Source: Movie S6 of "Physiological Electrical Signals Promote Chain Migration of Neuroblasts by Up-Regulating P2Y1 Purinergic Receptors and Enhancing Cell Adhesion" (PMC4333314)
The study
The authors culture neurospheres (balls of neural precursor cells) from the subventricular zone of adult C57BL/6 mouse brain, apply weak direct-current electric fields like those measured in brain tissue, and test how the cells migrate and whether the ATP receptor P2Y1 has a role.

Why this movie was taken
The caption gives only the movie number. The label shows a field of 10 mV/mm, with the positive pole (anode) on the left and the negative pole (cathode) on the right. From the file order it is probably the neurosphere treated with siRNA against P2Y1 for about 72 h before the field, paired with a no-siRNA control; this is unsure, and it could be the control. Cells sit on a Matrigel-coated dish at 37 °C. Single grey transmitted-light panel, no fluorescent marker. The methods give one image every 10 min; no clock or scale bar is printed, and 33 frames would be a little over 5 h.

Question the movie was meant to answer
How do the cells of the neurosphere move in the field, is there any preferred direction, and do they stay in contact or separate?

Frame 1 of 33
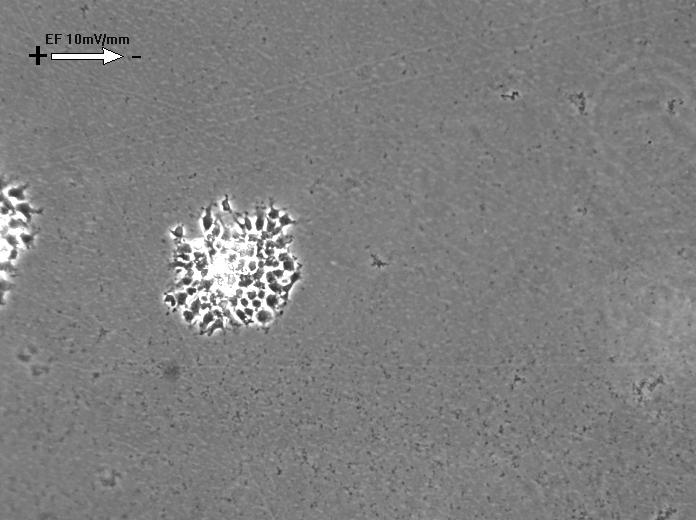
The neurosphere is a ball of neural precursors from the adult subventricular zone, and it has already attached to Matrigel and begun to flatten. Its core is still several cells thick, hence the intense phase halo, while the rim has thinned enough to show individual dark cell bodies. Rim cells extend short, tapered processes onto the matrix on all sides, as expected if laminin-binding integrins give them traction and the free edge draws them outward. Most bodies still touch their neighbours; one cell beyond the upper rim and another at the upper anode-side corner look nearly detached. I see no bias toward the cathode yet, so this looks like radial dispersal. A second neurosphere lies on the anode side.

In the brain, neuroblasts from this region travel in chains toward the olfactory bulb, each extending a leading process and then pulling its nucleus forward. In other work, adult precursors on Matrigel moved quickly toward the cathode at 250 mV/mm [PMC3166127], a field 25 times stronger than this one, so a weaker response here would not be surprising. P2Y1, a Gq-coupled receptor for extracellular adenine nucleotides, mobilises calcium and could link the field to polarity or to signalling between cells. If this is the knockdown, the test is whether cells still move but lose direction. One frame cannot show motility or whether P2Y1 is depleted.

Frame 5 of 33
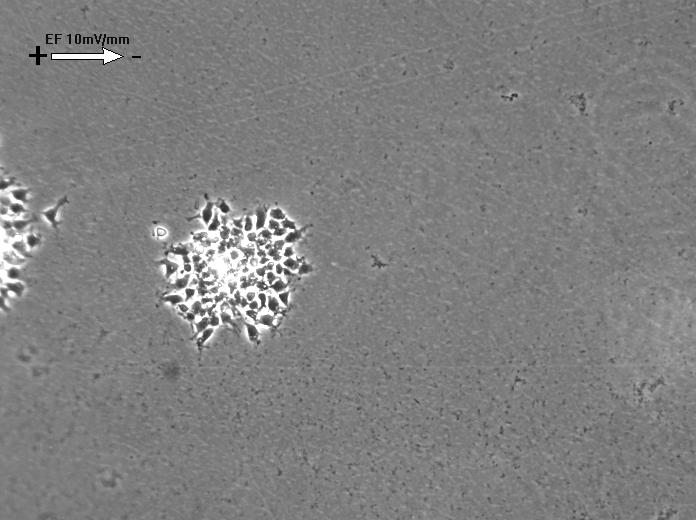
The neurosphere keeps flattening and spreading radially, so over roughly 40 minutes adhesion and outward crawling, not the field, seem to dominate. Its bright, multilayered core shrinks as more bodies become separately visible, while rim cells advance modestly on the cathode, anode and lower sides. Most stay in contact, including the upper-rim cell that I called nearly detached.

Two cells do separate. On the neighbouring sphere, a cell stretches toward the cathode, loses its visible link to the cells behind and then forks its leading process. Protrusion, traction and rear release therefore still work. Only that sphere's cathode-facing edge is visible, so this exit cannot show galvanotaxis. The corner cell of the main sphere instead shifts toward the anode, then shortens and becomes rounded and refractile; it has probably lost adhesion, though rounding for division or early death is possible.

Motility is clear, a shared direction is not, and this early stage cannot say whether P2Y1 loss is the reason.

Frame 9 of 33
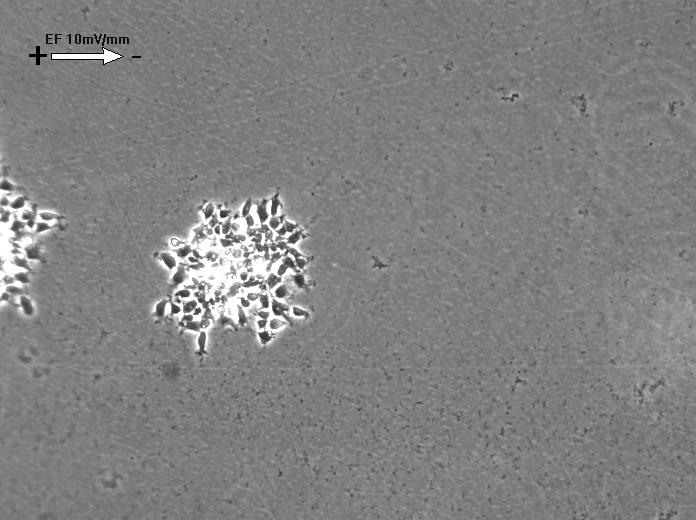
The precursors are restoring contact rather than dispersing. On the neighbouring sphere, the separated cell holds its position, reaches back with a trailing process, and the cells behind advance until they touch it. The anode-side corner cell spreads again, stretches back to the main sphere and then rounds up at its rim. That re-spreading argues against my early-death suggestion, and with no second daughter visible, temporary loss of adhesion looks likelier than division. Cell-cell adhesion, perhaps through cadherins or NCAM, probably reseals such links; in vivo it also helps hold neuroblast chains together.

Rim cells remain motile but uncoordinated: some elongate away from the core at right angles to the field, others reach toward either pole. The sphere's outline gains little, and its bright, multilayered core grows again after its earlier shrinkage, so the flattening I described has stalled at the rim and begun to reverse in the centre, probably because cells there are rounding or piling up. After roughly 80 minutes neither pole is favoured. That would fit loss of directional sensing after P2Y1 knockdown, but also a slow response to a weak field.

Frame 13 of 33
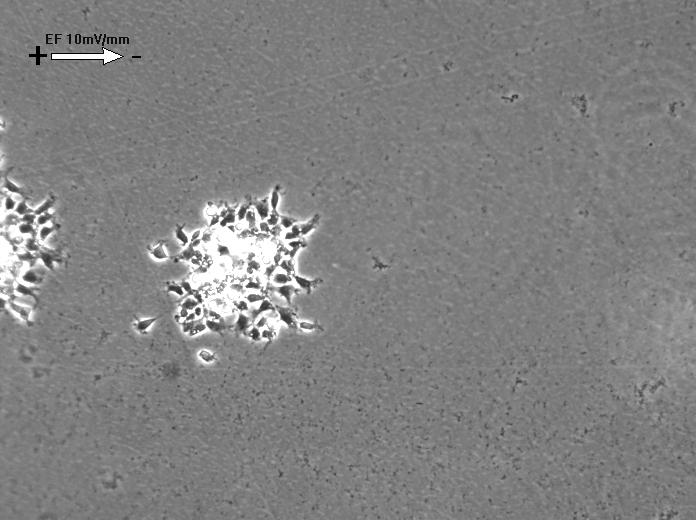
Cells are now breaking away from the main sphere, though not the one that had just returned: the anode-side corner cell flattens back down and stays attached to the rim. Below it on the anode side, a lower rim cell elongates outward, draws out its rear link and comes free, still holding a tapered process toward the sphere. A second rim cell, next to the corner cell, stretches on a thinning tether until it appears to separate, and a cell beneath the sphere detaches and rounds up. Cathode-side rim cells extend forked or slender processes but stay attached.

Meanwhile the main body pulls in: its lower anode-side rim retreats by about one cell width, and the core's phase halo spreads to roughly twice its area, suggesting that cells are piling up again. Actomyosin tension within the cluster is probably overcoming cell-cell links at the rim, and the cathode side advances slightly. This could be early cathodal drift leaving loose cells behind, or merely contraction. The freed cells' anodal and downward displacements argue against uniform cathodal guidance, but three cells cannot establish an anodal preference or implicate P2Y1.

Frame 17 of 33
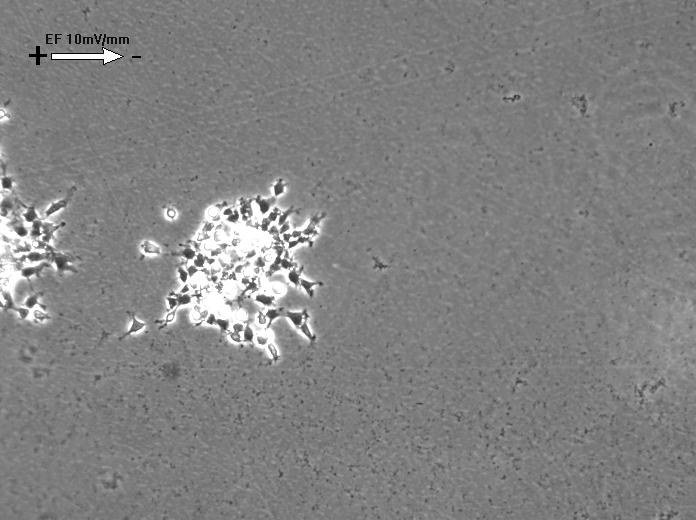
The precursors keep exchanging between the cluster and the matrix, without a shared heading. At the upper anode-side corner a rim cell elongates, breaks free and then rounds up and becomes refractile. Its rear release outpaced its grip on Matrigel, most likely, though mitosis or early death could look similar at this stage. The two earlier anode-side escapees inch only about half a cell length farther toward the anode, reshaping their processes as they go. The cell freed beneath the sphere does the opposite: it crawls cathodeward by more than a cell length and rejoins the lower rim, so its downward escape was only temporary.

The core stays piled up with rounded, refractile bodies, while the cathode rim gains little, favouring contraction over the cathodal drift I considered. The neighbouring sphere's visible edge does send cells cathodeward, but also opens gaps behind a small lower group. Motility and re-adhesion persist; weak guidance remains possible, and these few opposed paths cannot reveal P2Y1's role.

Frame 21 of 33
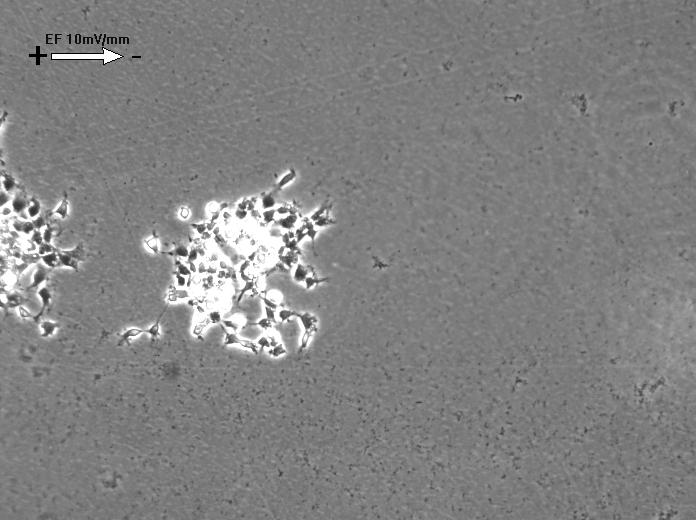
The precursors reconnect again, this time building a short chain. A lower anode-side rim cell elongates, leaves a long, thin tether to the sphere and reaches the lone escapee below it, giving a two-cell file that points away from the cathode. SVZ neuroblasts use one another as substrate in vivo, and contact may similarly have guided this cell, though two cells are weak evidence. The corner cell spreads again, sends a process to the rim, then rounds up closer to the sphere; its recovery makes the mitosis or death I allowed last time unlikely and suggests repeated cycles of gripping and releasing Matrigel.

Cathode-side cells now advance by roughly a cell width, and an upper rim cell stretches obliquely outward on a stalk. Gaps open in the lower core as bodies there elongate, so some spreading resumes against contraction. On the neighbouring sphere, a stretched cell bridges part of the gap to the lower group. A weak cathodal bias is possible, but the opposed chain argues against uniform guidance, and P2Y1's part remains untested.

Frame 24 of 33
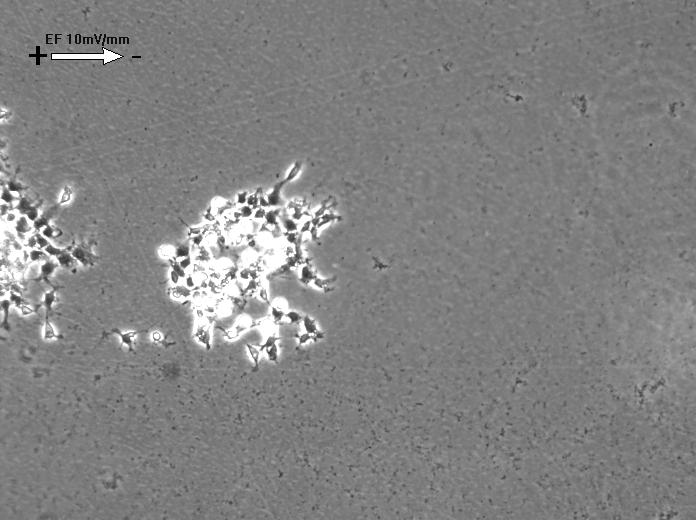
The main sphere reclaims loose cells on its anode side while its link to the two-cell file changes. The small upper-corner cell rejoins the rim by elongating. The cell below it stretches, lets go and becomes a smooth, refractile ball, then comes to rest against the rim about a cell width closer. Recoil of its process probably helped pull it in, though this rounding could also be mitotic; no daughters are visible.

The file's first tether shortens away from the sphere and disappears, and the nearer cell that made it rounds up beside its partner. By the end a barely resolved thread runs instead from the outer cell, past the rounded one, to the sphere's rim. The file has thus probably exchanged one link for another rather than been cut off, though whether this thread is new or was simply too thin to see before is unclear.

The core remains piled up, with its halo as wide as at any time so far, but gaps between it and the lower cells stay open, so the sphere loosens at its lower side without flattening as a whole. The upper stalked cell extends farther obliquely. The main cathode rim gains little; the neighbouring sphere's edge advances roughly a cell width. Returning cells move cathodeward, but that is also toward their sphere, so adhesion explains it as well as the field does.

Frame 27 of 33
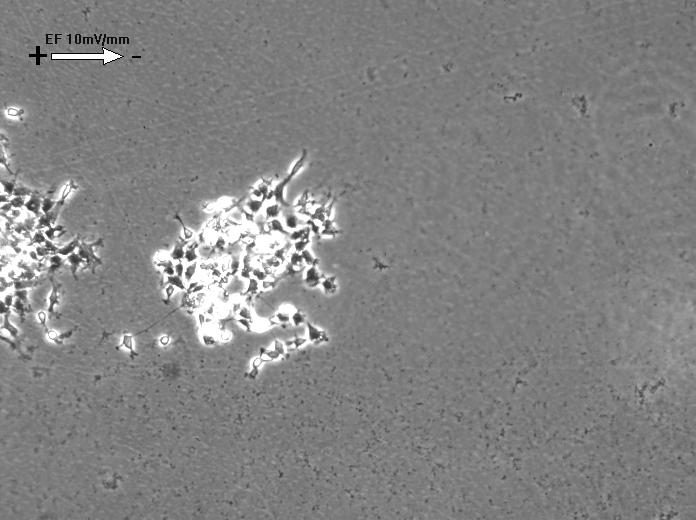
The precursors rearrange mainly through their cell-cell links, with little net travel. Below the main sphere, several rim cells draw away from the core and line up in an oblique file, joined to the rest at its cathode-side end. The gap behind them widens, so contact within the file is probably outlasting weaker links to the core. Its free end points toward the anode and downward.

The thread from the outer cell of the loose pair to the sphere becomes distinct and stays straight, so this link holds and is probably under tension. The inner cell stays rounded, separates from its partner and shifts slightly toward the sphere.

The refractile corner ball begins merging into the rim without visible daughters, favouring re-adhesion over mitosis. Rim processes lengthen upward and anodeward, while the main cathode edge barely gains. A neighbouring-sphere cell moves roughly a cell width cathodeward, but its origin is cropped. Motility persists without a shared heading; P2Y1's role stays unresolved.

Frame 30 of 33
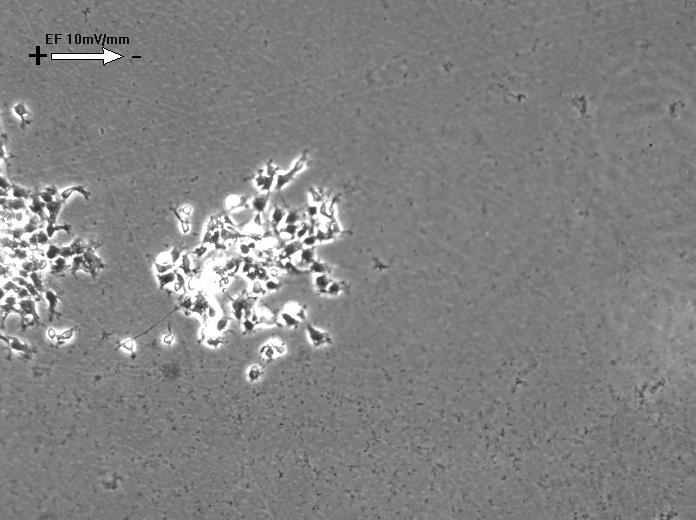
Cell-cell links now fail inside groups as well as at the core, so the cluster is fragmenting. The file below the main sphere first parts from the spread cell at its cathode-side end. Its outermost cell then lets go and rounds up, while the middle cells draw into a compact clump. Its internal contacts were thus weaker than I suggested; actomyosin tension probably broke them as Matrigel grip weakened.

At the upper anode-side rim, a refractile cell buds off and a stalked neighbour loses its body contact with the sphere; the two then meet, so loose cells still re-adhere. The straight tether persists, showing a stable link, yet its cell barely moves.

The core opens into more separate bodies. The main cathode rim gains about half a cell width, and a neighbouring-sphere cell bends its process cathodeward while a loose cell above it spreads and shifts slightly that way. A weak cathodal bias remains possible, but the fragments do not share it, and P2Y1's role is unresolved.

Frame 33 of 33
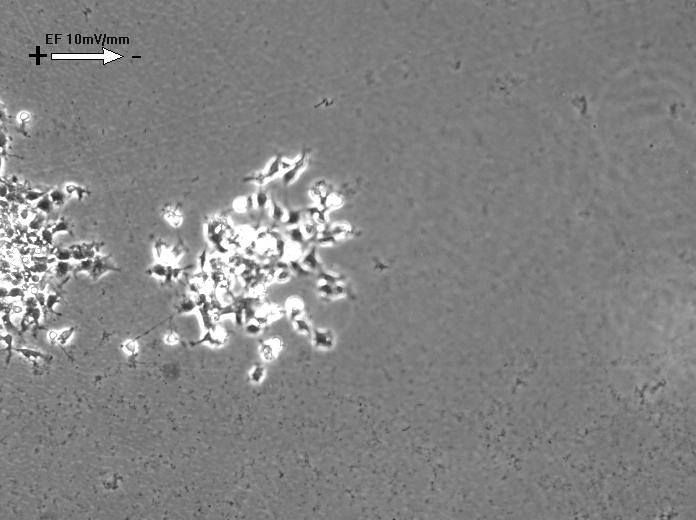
The main sphere keeps fragmenting, and it now sheds a group rather than single cells. On its anode side, several cells draw away together while one elongated cell bridges the widening gap; that bridge then thins until at most a fine process remains. Contacts within the group outlast its link to the core, probably because outward traction and cortical tension concentrate on the few bridging cells. The loose upper pair puts a fine thread down to this group, then compacts about a cell width farther toward the anode.

Other cells head elsewhere. Below, a short file still points obliquely cathodeward with little advance. Cells at the upper cathode rim become refractile and gain little ground; the final frame is out of focus, so its rounder, thicker-looking bodies there cannot be taken as further rounding. The neighbouring sphere's leading group extends a process cathodeward, but the loose cell above it rounds up again.

Over roughly five hours, cells stay motile, repeatedly separating and rejoining. The centre of the main cell mass shifts less than two cell widths cathodeward, and individual cells show no consistent shared cathodal migration. That fits impaired guidance after P2Y1 knockdown, but without confirmed treatment it cannot show P2Y1 is responsible.

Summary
The cluster's shape reflects a contest between traction on Matrigel, cell-cell adhesion and contractile tension; these mechanisms are inferred, not labelled. Times assume 10 min per frame. At the start (frame 1), the compact neurosphere has flattened at its rim, and over the first 40 min (frame 5) precursors spread in most directions while the bright, piled-up core shrinks. By 80 min (frame 9) spreading has stalled and the core is growing again; by about 2 h (frame 13), anode-side cells break away, suggesting contraction, and the core stays piled up until about 260 min (frame 27). Around 200 min (frame 21), a two-cell file trails from the anode side while cathode-side and upper cells extend outward. Cells repeatedly let go, round up and re-adhere. From frame 27, a file separates below and the core opens quickly; by 320 min (frame 33, out of focus), the sphere has broken into a looser core with small groups and single cells. Over the whole movie the cathode-side rim advances about four cell widths and the anode side of the main mass about one, an asymmetry my stepwise notes understated. Upward and downward spread is comparable to the cathodal gain.

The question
The movie answers this partly. Cells remain motile but spread unevenly, in several directions, without coordinated migration to the cathode. There is a small net cathodal shift: the centre of the main cell mass moves about one and a half to two cell widths, roughly one seventh of its starting width, and the neighbouring sphere's edge advances five to six cell widths cathodeward. Substrate marks move too little to explain this.

Companion movies give context but no settled control. In S2, also labelled 10 mV/mm, the sphere shifts cathodeward by about a third of its starting width, its anode rim pulls in and the cells stay one connected mass. In S5, labelled "NO EF and P2Y1 KD control", cells scatter to both sides and the centre hardly moves along the same axis. Against this, the sphere in S1, which carries no field label, spreads both ways yet shifts about as much as S2, so one sphere's asymmetry does not prove a field response. Loss of contact is not specific to the field either, since cells also scatter in S5. Here contact is intermittent: cells separate and rejoin through frames 9–24, then the sphere fragments in frames 27–33. The pattern fits a weakened cathodal response after P2Y1 knockdown, and S5's label makes a knockdown in this movie more plausible, but the treatment is not printed here and each condition is one sphere, so P2Y1's role is not established.

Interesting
First, the facing edges of the two spheres behave differently: the neighbour's advances toward the cathode, while the main sphere's hardly advances toward the anode. This argues against simple mutual attraction and could reveal residual field sensing. Confidence is moderate at best, because the neighbour is cropped and the two spheres may simply spread at different rates; reversing the field and tracking both edges would test it.

Second, rounding is reversible. The upper anode-side corner cell rounds and re-spreads repeatedly (frames 5–21), suggesting cycles of weakened integrin grip or cortical contraction. The behaviour is clear, the cause uncertain. Labelled paxillin and myosin, with mild ROCK or myosin inhibition, could separate these, while nuclear and death markers would exclude mitosis or dying cells.

Third, a fine, straight process joins an otherwise isolated cell to the sphere, faintly at frame 24 and clearly from frame 25 to 33, yet that cell barely moves. It could bear tension or carry signals; persistence is clear, function speculative. Laser cutting would test recoil, and calcium imaging would test signalling.

